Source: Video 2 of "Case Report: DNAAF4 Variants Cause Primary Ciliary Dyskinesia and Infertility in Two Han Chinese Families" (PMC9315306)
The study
The authors examine two unrelated Han Chinese patients with a clinical diagnosis of primary ciliary dyskinesia, each carrying a homozygous variant in DNAAF4, a gene involved in preassembly of the dynein motors of cilia and flagella: P1, a 19-year-old man (c.988C>T), and P2, a 37-year-old woman (c.733C>T). They compare patient samples with a normal control.

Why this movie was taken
It belongs to the high-speed video microscopy of living cells. Nasal brush biopsies were suspended in Medium 199, and strips of ciliated epithelium were imaged with an upright microscope and 40x objective at room temperature, recorded at 500 frames per second. One greyscale panel, with no fluorescent marker, label, clock or scale bar in the frames shown. The file has 2000 frames. The file has no descriptive caption; the frames fit a nasal epithelial strip, but whether it comes from P1, P2 or the control is unsure.

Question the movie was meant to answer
Do the cilia along the epithelial edge move, and if so, how and where?

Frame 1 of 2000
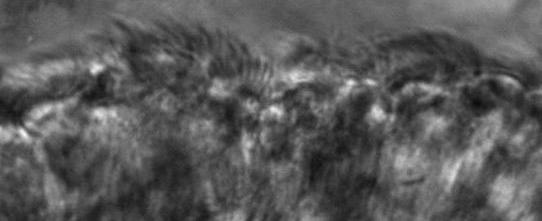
This strip of living nasal epithelium carries a fringe of motile cilia along its free edge, with the bodies of columnar cells packed beneath. Each multiciliated cell normally bears a couple of hundred cilia, each anchored by a basal body and built on a 9+2 axoneme. Outer and inner dynein arms use ATP to slide neighbouring microtubule doublets, and the axoneme turns that sliding into a fast effective stroke and a bent recovery stroke. Neighbouring cilia beat slightly out of step, forming metachronal waves that move mucus. DNAAF4 helps assemble the dynein arms in the cytoplasm before they are carried into the cilium, so its loss would be expected to leave cilia that are built but poorly powered or immotile. The recording tests for that.

At this instant the cilia are present, long and densely packed. In one patch they lean well over and grade into upright, separate shafts at its flank. In the next patch they rise steeply from the surface at the corresponding flank and arch over the cells toward the same side, so the two patches differ in how far the cilia bend rather than in the direction they lean. These graded angles could be successive phases of a travelling wave, or stationary cilia resting in different postures. One frame cannot separate the two, nor identify the donor, so presence of cilia says nothing yet about dynein function.

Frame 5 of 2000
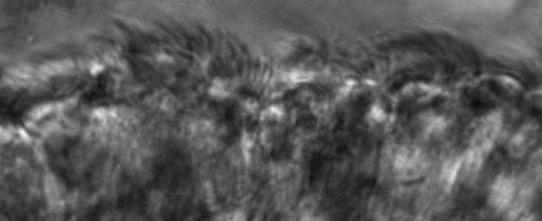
The cilia hold the same pose over this interval: the leaning patch, the upright shafts at its flank and the arched patch beside it all keep their angles, and the cell surface beneath them stays in place. The faint differences in texture within the cell bodies are no larger than image noise and do not indicate cell activity.

This does not yet show failed dynein motors. The step is probably about 8 ms, because at this spacing the beating cilia in a companion recording (Video 3) cycle at a normal 10 to 16 Hz; a shorter step would make their beat impossibly fast. Healthy nasal cilia at room temperature average about 12 Hz (PMC8305583), so 8 ms is roughly a tenth of a cycle. The beating cilia in the companion visibly shift over one such step. Stillness therefore leans slightly toward immotile cilia, but a pause or the slow part of a recovery stroke remains possible until a longer interval has been sampled.

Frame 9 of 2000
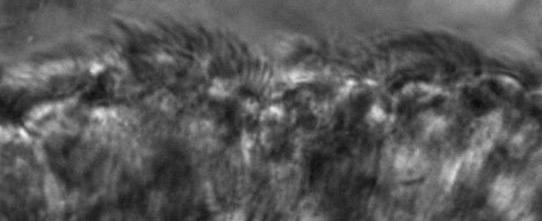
The cilia still hold their pose in both patches, and the upright shafts at the flank of the first patch keep their angles and spacing. The largest difference lies in the cell bodies below the fringe, where it amounts only to faint changes in grain, so neither ciliary beating nor cytoplasmic movement can be read from it.

The sampled span is now probably about 16 ms, close to a fifth of a normal beat cycle. The stillness is slightly more informative than before because it covers the whole fringe. In healthy airway epithelium, metachronal coordination puts neighbouring cilia at different phases, so a strip this wide would be likely to include some in the fast effective stroke, whose tips could travel a few micrometres in that time. None visibly does. This leans toward stationary cilia in different resting postures, perhaps lacking working dynein arms, but a pause or slow beat remains possible.

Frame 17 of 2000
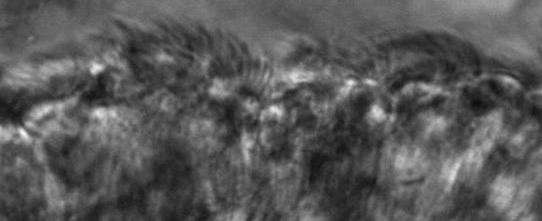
The cilia still show no stroke: the leaning patch, the upright shafts and the arched patch keep their bends. Slight differences in shaft contrast at the flank of the first patch and in the cell bodies are no larger than flicker and form no sweep in one direction.

The sampled span is now probably about 32 ms, more than a third of a cycle for healthy nasal cilia at room temperature. A cilium in its effective stroke should have swept through much of its arc by now, and one in recovery should have begun to shift. The shared stillness strengthens the case that the axonemes are not generating sliding, as expected if outer and inner dynein arms were missing after failed preassembly. The differing angles would then be resting postures rather than wave phases. Yet a pause, very slow beating or cell injury during brushing could look the same, so a full cycle is still needed.

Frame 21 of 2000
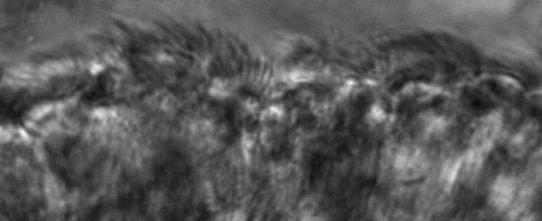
The cilia again make no visible stroke: the leaning patch, the upright shafts at its flank and the arched patch keep their bends, and the cell surface beneath them stays in place. The strongest difference is a slight softening of grain around the apical cytoplasm beside the first patch. The boundaries there do not shift, so it reports neither organelle movement nor a tug from beating cilia.

The span is now probably about 40 ms, approaching half of a typical healthy cycle at room temperature. A normal effective stroke takes only a few tens of milliseconds, so a cilium caught in one at the start should have finished it, and neighbours in recovery should have changed their bend. Axonemes without working dynein arms would probably stay like this, but resting or injured cilia would too, and slow or low-amplitude beating needs a longer span to exclude.

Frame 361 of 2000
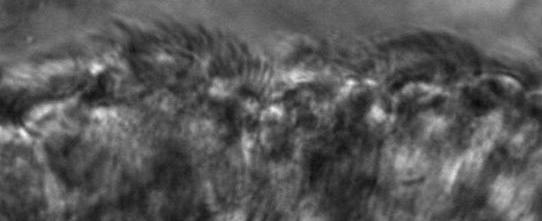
The cilia keep the same posture throughout this interval: the leaning patch, the upright shafts at its flank and the arched patch keep their bends and spacing, with no stroke in the closely spaced frames between its ends. The elapsed time is now probably about 0.72 s, enough for some eight healthy beats at room temperature. The patches show no rhythmic displacement of even a hundredth of a cilium's length beyond a tremor shared with the cell bodies, so fixed resting postures fit far better than phases of a metachronal wave. A small, blurred tuft between the patches does flutter faintly and irregularly, without a beat, which is probably passive jostling of limp cilia or adherent mucus.

Axonemes that cannot slide their doublets would behave this way, and other preassembly-factor defects that remove both outer and inner dynein arms commonly leave cilia immotile (for example PIH1D3, PMC5309803). The strip therefore looks more like patient tissue than a healthy control, though brushing injury could also stop cilia.

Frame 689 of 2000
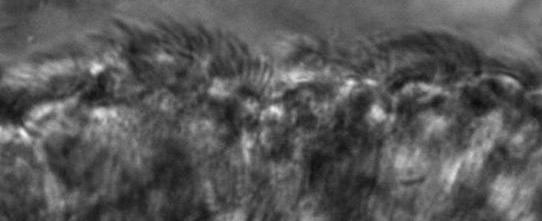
The cilia still generate no visible stroke. The leaning patch, the upright shafts at its flank and the arched patch keep the same resting bends, and slight contrast changes among the shafts and in the apical cytoplasm come and go like flicker. The elapsed time is now probably about 1.4 s, enough for more than fifteen healthy beats at room temperature, and the closely spaced frames in between contain none.

A small speck in the medium just above the fringe jitters irregularly by a fraction of its own width but keeps returning to the same place. It moves independently of the tissue, so it is not on the optics; it is probably held in mucus or tethered, and shaken by thermal motion. Being held, it cannot rule out slow flow, but it shows no rhythmic to-and-fro push of the kind beating cilia nearby might give it. The axonemes are therefore probably not sliding their doublets, as expected after failed dynein-arm preassembly. However, ATP depletion in brush-injured cells could also stop cilia, by locking intact dyneins in rigor, and video alone cannot exclude that.

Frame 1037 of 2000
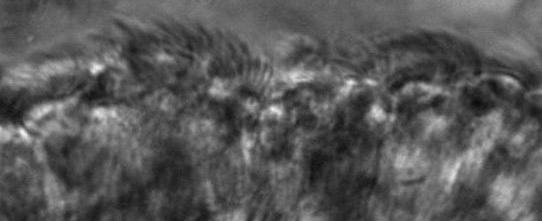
The cilia remain stationary. The leaning tips, the upright shafts at their flank and the arched patch keep their bends, with no twitch or sweep in the closely spaced frames near the end, and the cell surface beneath is not tugged. The elapsed time is now probably about 2.1 s, so even cilia beating at only one cycle per second should have completed about two beats.

In other PCD cases, combined loss of outer and inner arms commonly abolishes movement, and the absence of even a visible twitch fits such a broad preassembly failure. It is not specific, however: airway cells with DNAI1 mutations, which lack outer arms, also had immotile cilia (PMC2650261). Stillness therefore cannot show which arms are missing, nor exclude injury or rigor.

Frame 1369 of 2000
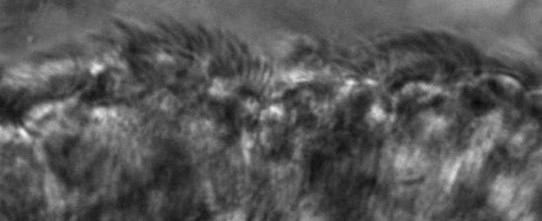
The cilia remain immotile, and the tissue is in the same state as before. The leaning patch, the upright shafts at its flank and the arched patch keep their bends and spacing, and contrast changes among the shafts come and go without a sweep. The span is now probably about 2.7 s, some thirty healthy beats at room temperature.

Only the blurred tuft between the patches keeps fluttering faintly, irregularly and without rhythm. Beating neighbours would be expected to rock stalled cilia and tug the shared cell surface in time with their beat, so the lack of any rhythm suggests that no active cells are close by. A defect shared by every cell, such as failed dynein-arm preassembly, explains this more simply than patchy brushing injury, though damage to the whole strip would look the same.

The two patches lean toward the same side. That could reflect a common alignment of their basal bodies, or fluid movement during mounting could have combed limp cilia one way; the movie cannot tell these apart.

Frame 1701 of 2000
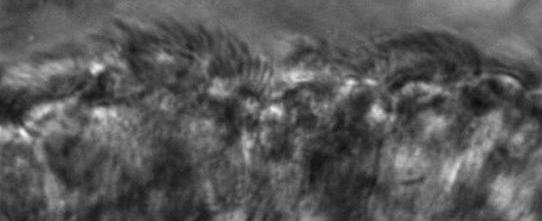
The cilia remain immotile across the strip. The leaning patch, the upright shafts at its flank and the arched patch keep their resting bends, and the cell surface beneath them shows only passing contrast changes. Five or so closely spaced exposures near the end, probably covering about 30 ms, contain no twitch. The sampled span is now probably about 3.4 s, so even a beat near one cycle every two seconds should have shown itself.

The cells still carry a dense fringe of long cilia, which separates this from defects of multiciliated-cell formation such as MCIDAS or CCNO deficiency, where cilia are sparse (PMC4715136). In the alga Chlamydomonas, loss of the DNAAF4 counterpart also shortens cilia, but dynein-assembly defects in humans do not (PMC11020789). DNAAF4 works with chaperones in the cytoplasm to fold and assemble the motors. Long but unpowered cilia therefore fit preassembly failure, though this view cannot show the missing arms, identify the donor or exclude injury-related arrest.

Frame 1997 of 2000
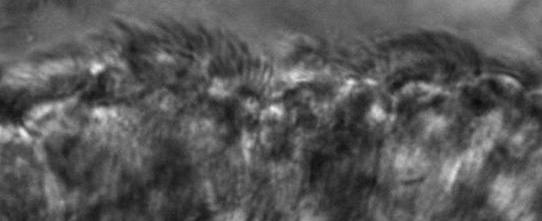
The cilia end the recording as they began it, immotile. The leaning patch, the upright shafts at its flank and the arched patch keep their bends, and the final closely spaced exposures show only flickering contrast among the shafts, with no stroke or twitch. The sampled span is now probably about 4 s, more than forty healthy beats at room temperature, so the answer for this strip is that no cilium visibly beats anywhere along the edge. The only movement is the faint, unrhythmic flutter of the tuft between the patches and the jitter of the held speck, both probably passive.

In a living airway, a fringe like this could not propel mucus, leaving clearance largely to coughing. The companion recordings set it in context: cilia beat vigorously all along the edge in Video 3, while in Video 1 only short stretches sway slowly, about 1.5 times per second. The stillness here best fits a patient's axonemes lacking working dynein arms, as DNAAF4 loss would predict, but the donor remains an inference. Immunostaining for arm proteins such as DNAH5 and DNALI1, or electron microscopy, could separate missing motors from injury-related arrest.

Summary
Airway multiciliated cells move mucus when axonemal dynein arms use ATP to slide microtubule doublets, producing strokes that neighbouring cilia coordinate into metachronal waves. DNAAF4 acts earlier, helping assemble those motors in the cytoplasm. This strip has a dense fringe of long cilia, but they make no visible stroke. At frame 1 one patch leans, grading into upright shafts at its flank, while the next arches over the cells toward the same side. The same bends persist at frame 17 (probably about 32 ms), 361 (0.72 s), 1369 (2.7 s) and 1997 (about 4 s). These times assume that the companion recording of beating cilia (Video 3) shares the time base; its cilia then beat at 10 to 16 Hz, near the room-temperature average of about 12 Hz (PMC8305583). Four seconds would normally hold more than forty beats. Across all the sampled frames, neither patch shows rhythmic movement beyond a minute tremor shared with the cell bodies. The differing bends are therefore resting postures rather than wave phases. A blurred tuft between the patches flutters faintly and irregularly, and a speck in the medium jitters in place; both look passive. Unpowered axonemes probably explain the arrest, but the motors themselves are not seen.

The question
No: the cilia do not visibly beat anywhere along this edge, so there is no stroke pattern or wave to describe. The movie answers this clearly for the recorded four seconds. Early frames (1 to 21) cover less than half a beat and could not decide; frames 361, 689, 1037, 1369, 1701 and 1997, and the closely spaced frames between them, show unchanged postures. Movements of a patch by well under a hundredth of a cilium's length would have been noticed, although a brief twitch of a single cilium is not strictly excluded. By contrast, the whole edge beats in Video 3, and short stretches sway slowly in Video 1. Why these cilia are still is answered only partly. DNAAF4 loss fits well, but the donor is unidentified, and brushing injury or ATP depletion could also stop cilia.

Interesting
First, the two patches rest bent toward the same side, although not equally far. A shared basal-body alignment could explain this, or flow during mounting could have combed limp cilia one way. Confidence in the shared lean is good, in its cause low. Mapping basal feet by electron microscopy, in patient and control cells, would test it.

Second, neighbouring cilia in the arched patch share a persistent bend. Intrinsic axonemal curvature, tethering by residual mucus, or rigor of intact dyneins could hold it. The shared bend is fairly clear, its cause is not. Washing with a mucolytic would test tethering; adding ATP to demembranated cilia would release rigor and restart intact motors, but not missing ones.

Third, no rhythmic residual movement occurs, only the tuft's irregular flutter, so arrest seems shared across the strip. This could mean both outer and inner arms are lost, but outer-arm loss from DNAI1 mutation can also leave cilia immotile (PMC2650261), and a patient with another preassembly defect, in PIH1D3, had still patches beside beating ones (PMC5309803). Confidence is moderate for shared arrest, low for its cause. DNAH5 and DNALI1 immunostaining, with viability dyes and repeat imaging after culture, would separate motor loss from injury.

